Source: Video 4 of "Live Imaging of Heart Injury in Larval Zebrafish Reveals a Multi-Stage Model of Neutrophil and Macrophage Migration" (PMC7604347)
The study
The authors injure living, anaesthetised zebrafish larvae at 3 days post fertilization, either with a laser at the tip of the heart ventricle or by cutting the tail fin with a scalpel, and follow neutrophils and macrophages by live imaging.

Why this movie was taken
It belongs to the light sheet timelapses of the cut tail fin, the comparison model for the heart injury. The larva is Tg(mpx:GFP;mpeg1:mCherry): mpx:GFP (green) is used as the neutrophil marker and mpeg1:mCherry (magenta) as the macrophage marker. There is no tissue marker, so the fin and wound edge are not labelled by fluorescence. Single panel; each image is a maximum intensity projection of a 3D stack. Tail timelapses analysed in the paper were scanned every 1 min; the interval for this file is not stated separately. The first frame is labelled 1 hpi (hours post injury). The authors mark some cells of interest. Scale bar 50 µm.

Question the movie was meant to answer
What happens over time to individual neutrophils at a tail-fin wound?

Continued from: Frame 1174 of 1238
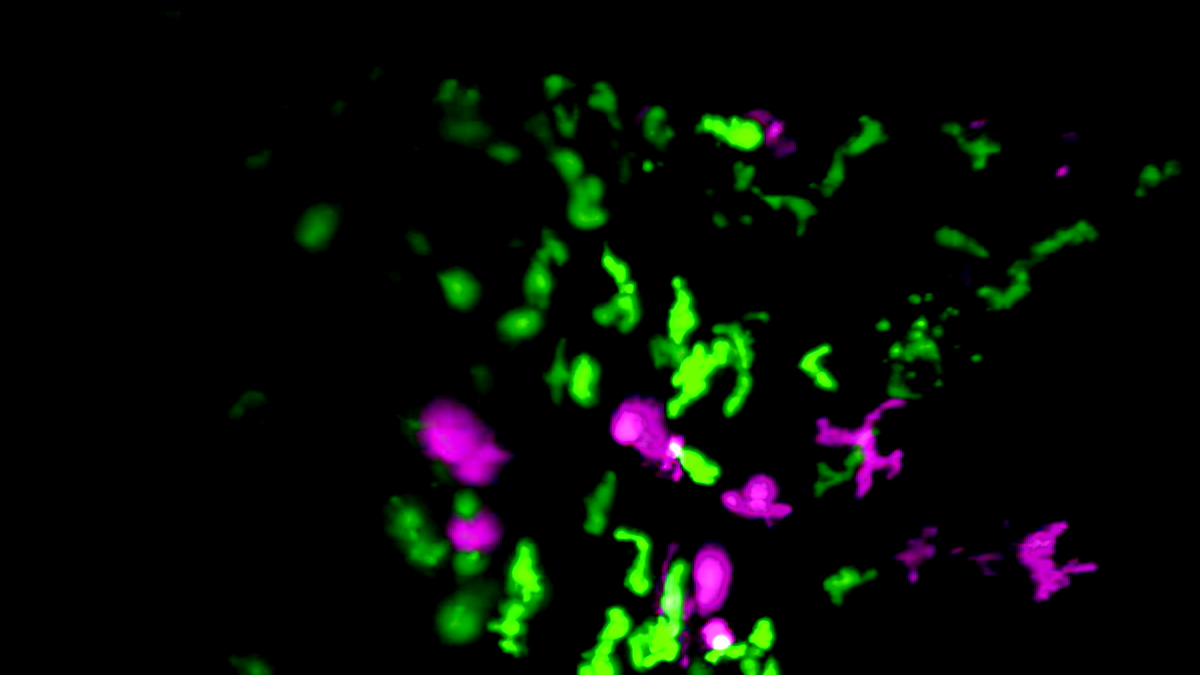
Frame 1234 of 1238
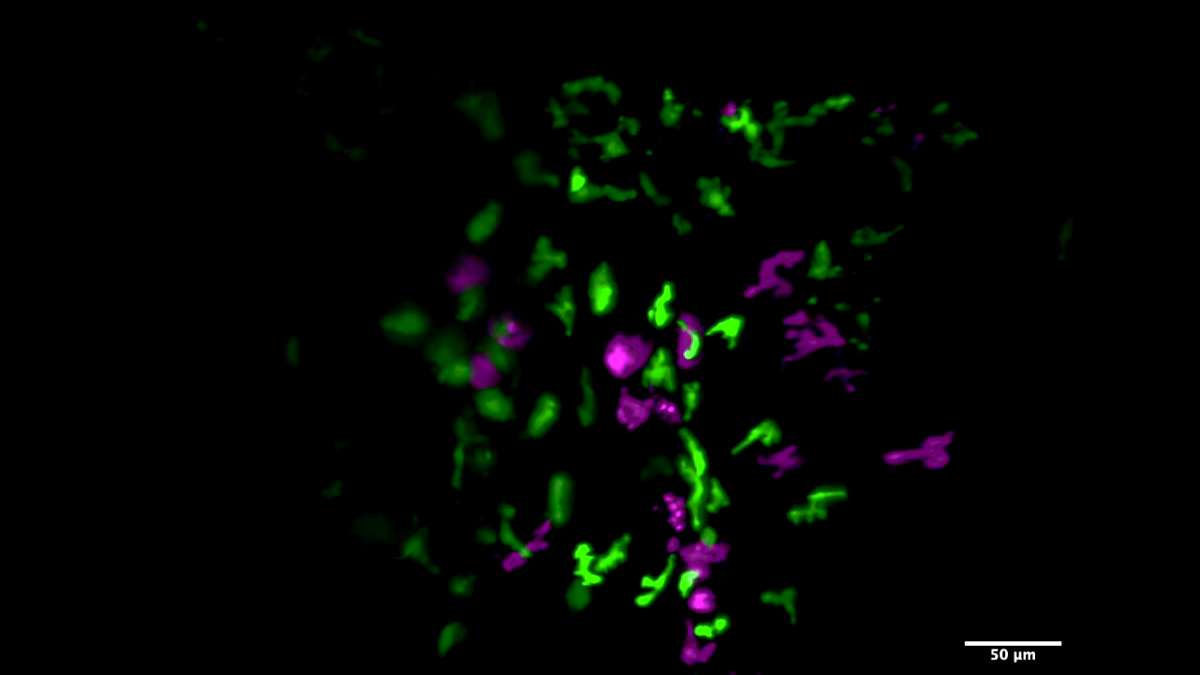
By the end of the movie, neutrophils and macrophages form a dense mixed band while the fourth debris patch thins out. A branched macrophage stretches along the patch's near edge and stays there, at times with a dark hollow, as many beads dwindle to a handful. This fits macrophage clearance, but no bead is clearly seen inside it; breakdown and the widening view could contribute, and the last frames fade to black, which is not biological loss.

Macrophages in the band are often rounded or lobed. One can be followed almost in place. It first carries intense GFP over much of its body, from an engulfed neutrophil, both reporters in one cell or overlap; it then becomes knobbly while neutrophils crowd around it, and ends as a cluster of small mCherry beads with no GFP. Apoptotic fragmentation of the macrophage explains this best, although vesicles holding the acid-stable reporter remain possible. Another ends with a curved GFP body inside its outline, suggestive of engulfed neutrophil material but possibly overlap in depth.

Many neutrophils remain elongated or branched. One becomes a smooth, bright sphere for several scans and then elongates again, so roundness alone does not mean death. The earlier small bead and bright pair can no longer be followed securely.

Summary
Neutrophils and macrophages react to signals from the cut fin; in other wounds these include hydrogen peroxide, lipids and chemokines. At 1 hpi (frame 19) about nine neutrophils and four macrophages are present. By frame 1228, at the same scale and before the picture fades out, there are about fifty separate neutrophil signals covering roughly six times the area, and about three times the macrophage area, in what is probably the same tissue. This supports accumulation. Frame numbers do not give time, because the movie pauses; it plays about 200 scans, which would be about 3.4 h if each took 1 min.

Neutrophils crawl by repeated protrusion and contraction. Three marked ones break down. The first, nearly stationary since the start, splits into a sphere and beads (352–382). The second loses about three-quarters of its GFP within two scans and leaves compact bodies (568–601). The third pinches into beads (850–871). A fourth patch of beads, already fragmented, enters as the view widens (1129–1174). Other neutrophils visit, gather and disperse around debris (328–1066), probably through short-lived local attraction. Macrophages contact debris and sometimes appear to engulf it (571, 898–907), but removal is slow. Most neutrophils remain motile at the end.

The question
The movie answers this partly. Individual neutrophils arrive or patrol, change shape repeatedly and visit debris, while the three marked cells die almost in place. Beads with retained GFP resemble apoptotic blebbing, but the second cell's rapid GFP loss also suggests membrane leakage, and no death marker shows the mechanism. Much apparent regrowth of dying cells is live neutrophils passing over them. Fragments then shrink, persist or are lost from view. Macrophage uptake is suggested for the first cell's sphere, which moves about 10 µm to a macrophage and vanishes (568–571), and for a small body at 898–907, but not proven in a projection. Most neutrophils cannot be followed from start to finish, so the proportion that die, stay or migrate away remains unknown.

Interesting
1. Neutrophils form brief swarms around dead-cell debris, including a crescent around a dark gap (610) and a larger cluster that loosens into a chain (1030). Dying neutrophils may release attractants that responders relay. In a similar larval tail wound, transient swarms also occur; late recruitment needs LTB4 signalling, and caspase inhibition does not change swarm frequency [PMC8298094], so apoptosis itself need not be the trigger. The gatherings are clear, but directed attraction is only moderately likely. Test by comparing tracks with simulated random crossings, then blocking LTB4 synthesis or its receptor.

2. A GFP bead survives many neutrophil contacts (937–1114). It may lack "eat-me" signals or lie where phagocytes cannot reach it. I am fairly sure that it persists, but not why. Test with annexin V or a phosphatidylserine sensor and single-plane 3D tracking.

3. One late macrophage carries bright GFP signal, is crowded by neutrophils and ends as mCherry beads without GFP (1171–1231). The paper's companion movie of the same larva shows a macrophage the authors mark as dying go the same way: overlap with GFP, crowding neutrophils, then scattered mCherry pieces. Macrophage death is therefore likelier than digestion alone, with moderate confidence; whether a neutrophil meal precedes it is open, since some cells in this line carry both reporters. Test with optical sections, a phagosomal acidity dye and a caspase reporter in macrophages.

